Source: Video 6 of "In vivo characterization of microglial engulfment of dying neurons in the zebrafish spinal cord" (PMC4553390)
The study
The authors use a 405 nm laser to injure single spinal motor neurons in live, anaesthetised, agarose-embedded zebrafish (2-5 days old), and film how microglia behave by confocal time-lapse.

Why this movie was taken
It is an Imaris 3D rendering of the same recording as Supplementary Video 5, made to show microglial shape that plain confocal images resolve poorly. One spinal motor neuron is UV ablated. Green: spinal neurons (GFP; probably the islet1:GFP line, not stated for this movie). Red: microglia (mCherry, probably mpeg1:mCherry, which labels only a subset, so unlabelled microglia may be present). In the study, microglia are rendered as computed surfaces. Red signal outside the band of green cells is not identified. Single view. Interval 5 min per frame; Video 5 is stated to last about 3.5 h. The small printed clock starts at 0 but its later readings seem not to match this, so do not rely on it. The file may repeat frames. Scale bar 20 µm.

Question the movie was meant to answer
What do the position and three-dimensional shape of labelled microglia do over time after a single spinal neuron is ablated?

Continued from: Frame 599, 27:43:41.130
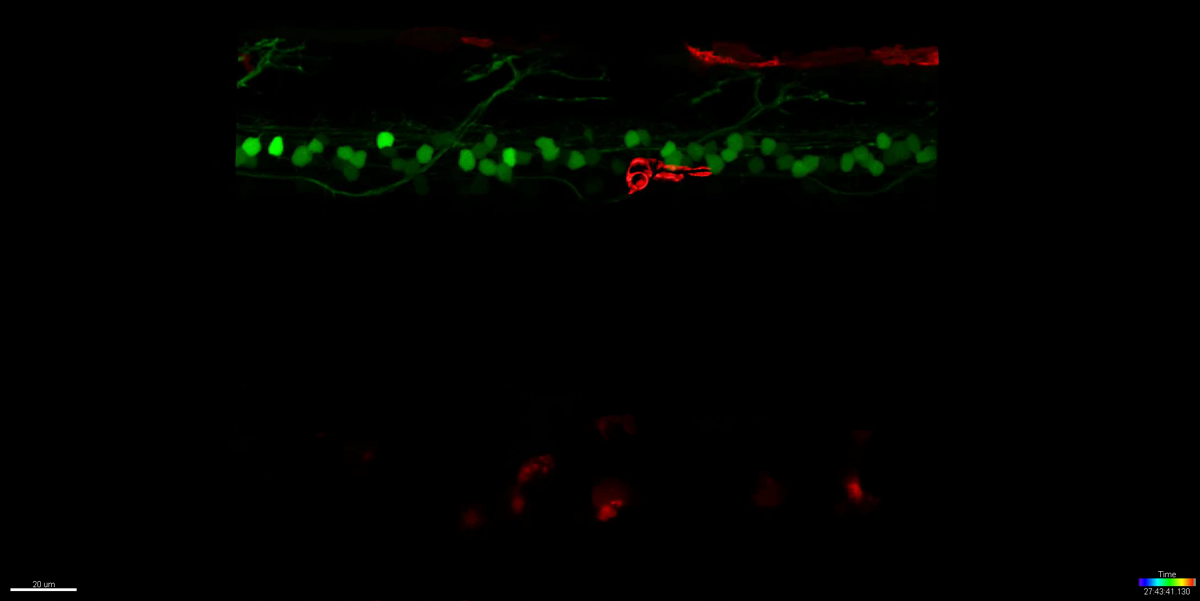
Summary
Microglia are motile phagocytes; in other work, dying neurons attract them and are engulfed. Clock readings here give order only: they reach 27:43, but at 5 min per frame the recording lasts about 3.3 h. At 0:00 one mCherry-labelled microglia, nearly 60 µm long, lay along the soma row. In the first 5 min one bright GFP soma vanished while the others only dimmed, so it was probably the ablated neuron. By 2:57 (about 20 min) the microglia had stretched to 70-75 µm behind a leading tip, then shifted its bulk 55-65 µm forward. It formed a hollow, cup-like structure about 11 µm across where that soma had been. From 3:00:12 the time stopped and the cord was only turned, revealing a rod-shaped body with a hollow lobe and a looped tip. By 7:25 (about 50 min) the cell had contracted to about 14 µm. The hollow then closed (by 12:52, about 85 min) and reopened (17:57, about 2 h), while branches extended and retracted locally until 27:43. Neighbouring somata and axons remained largely intact. Actin-driven protrusion and contraction probably powered these changes.

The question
The movie answers the question well for position and overall shape: the labelled microglia migrates process-first along the soma row (0:00-2:57), rounds up around a cup-like hollow where a GFP soma was lost (7:25), then stays there while cycling between compact, hollow and branched forms (12:52-27:43). The turning views at 3:00:12 show the hollow lobe and that several GFP overlaps were only projection. They do not prove engulfment. The authors describe phagocytosis in the companion Video 5, but the target had lost its GFP before the microglia arrived, so cargo could not be seen either way, and the lobe ends near the face of the imaged slab. With one cell and no unablated control, attraction to the injury is likely but not demonstrated.

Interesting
First, the hollow closes and reopens in a cell that stays put. Unrendered images show it dark through the imaged depth before it closes, so a real cavity is likely, but whether it is a phagosome, a vacuole or a cup is open. In zebrafish brain, many microglial cups are aborted (PMC9674339). A deeper stack with membrane, PI(3)P or acidification reporters and a lasting neuronal label would test this.

Second, the microglia travels as a narrow rod along the soma row, with its tip reaching the site within about 10 min, suggesting that somata or fibres guide it. The alignment is clear, but guidance is a guess and confined space could suffice. Ablating neurons at other positions, or disrupting the fibres, would test this.

Third, mCherry cells outside the cord also move. One patch beyond the arbors arrived by 3:00:12, and a small initial patch gave way to long streaks by the end, yet none entered the soma row. Injury signals may stay local, or the cord boundary may exclude these cells; their gathering may also be unrelated to the injury. I am fairly sure that none reached the site, but not of the cause or of their identity. Microglia-specific labels, graded laser doses and unablated controls would help.

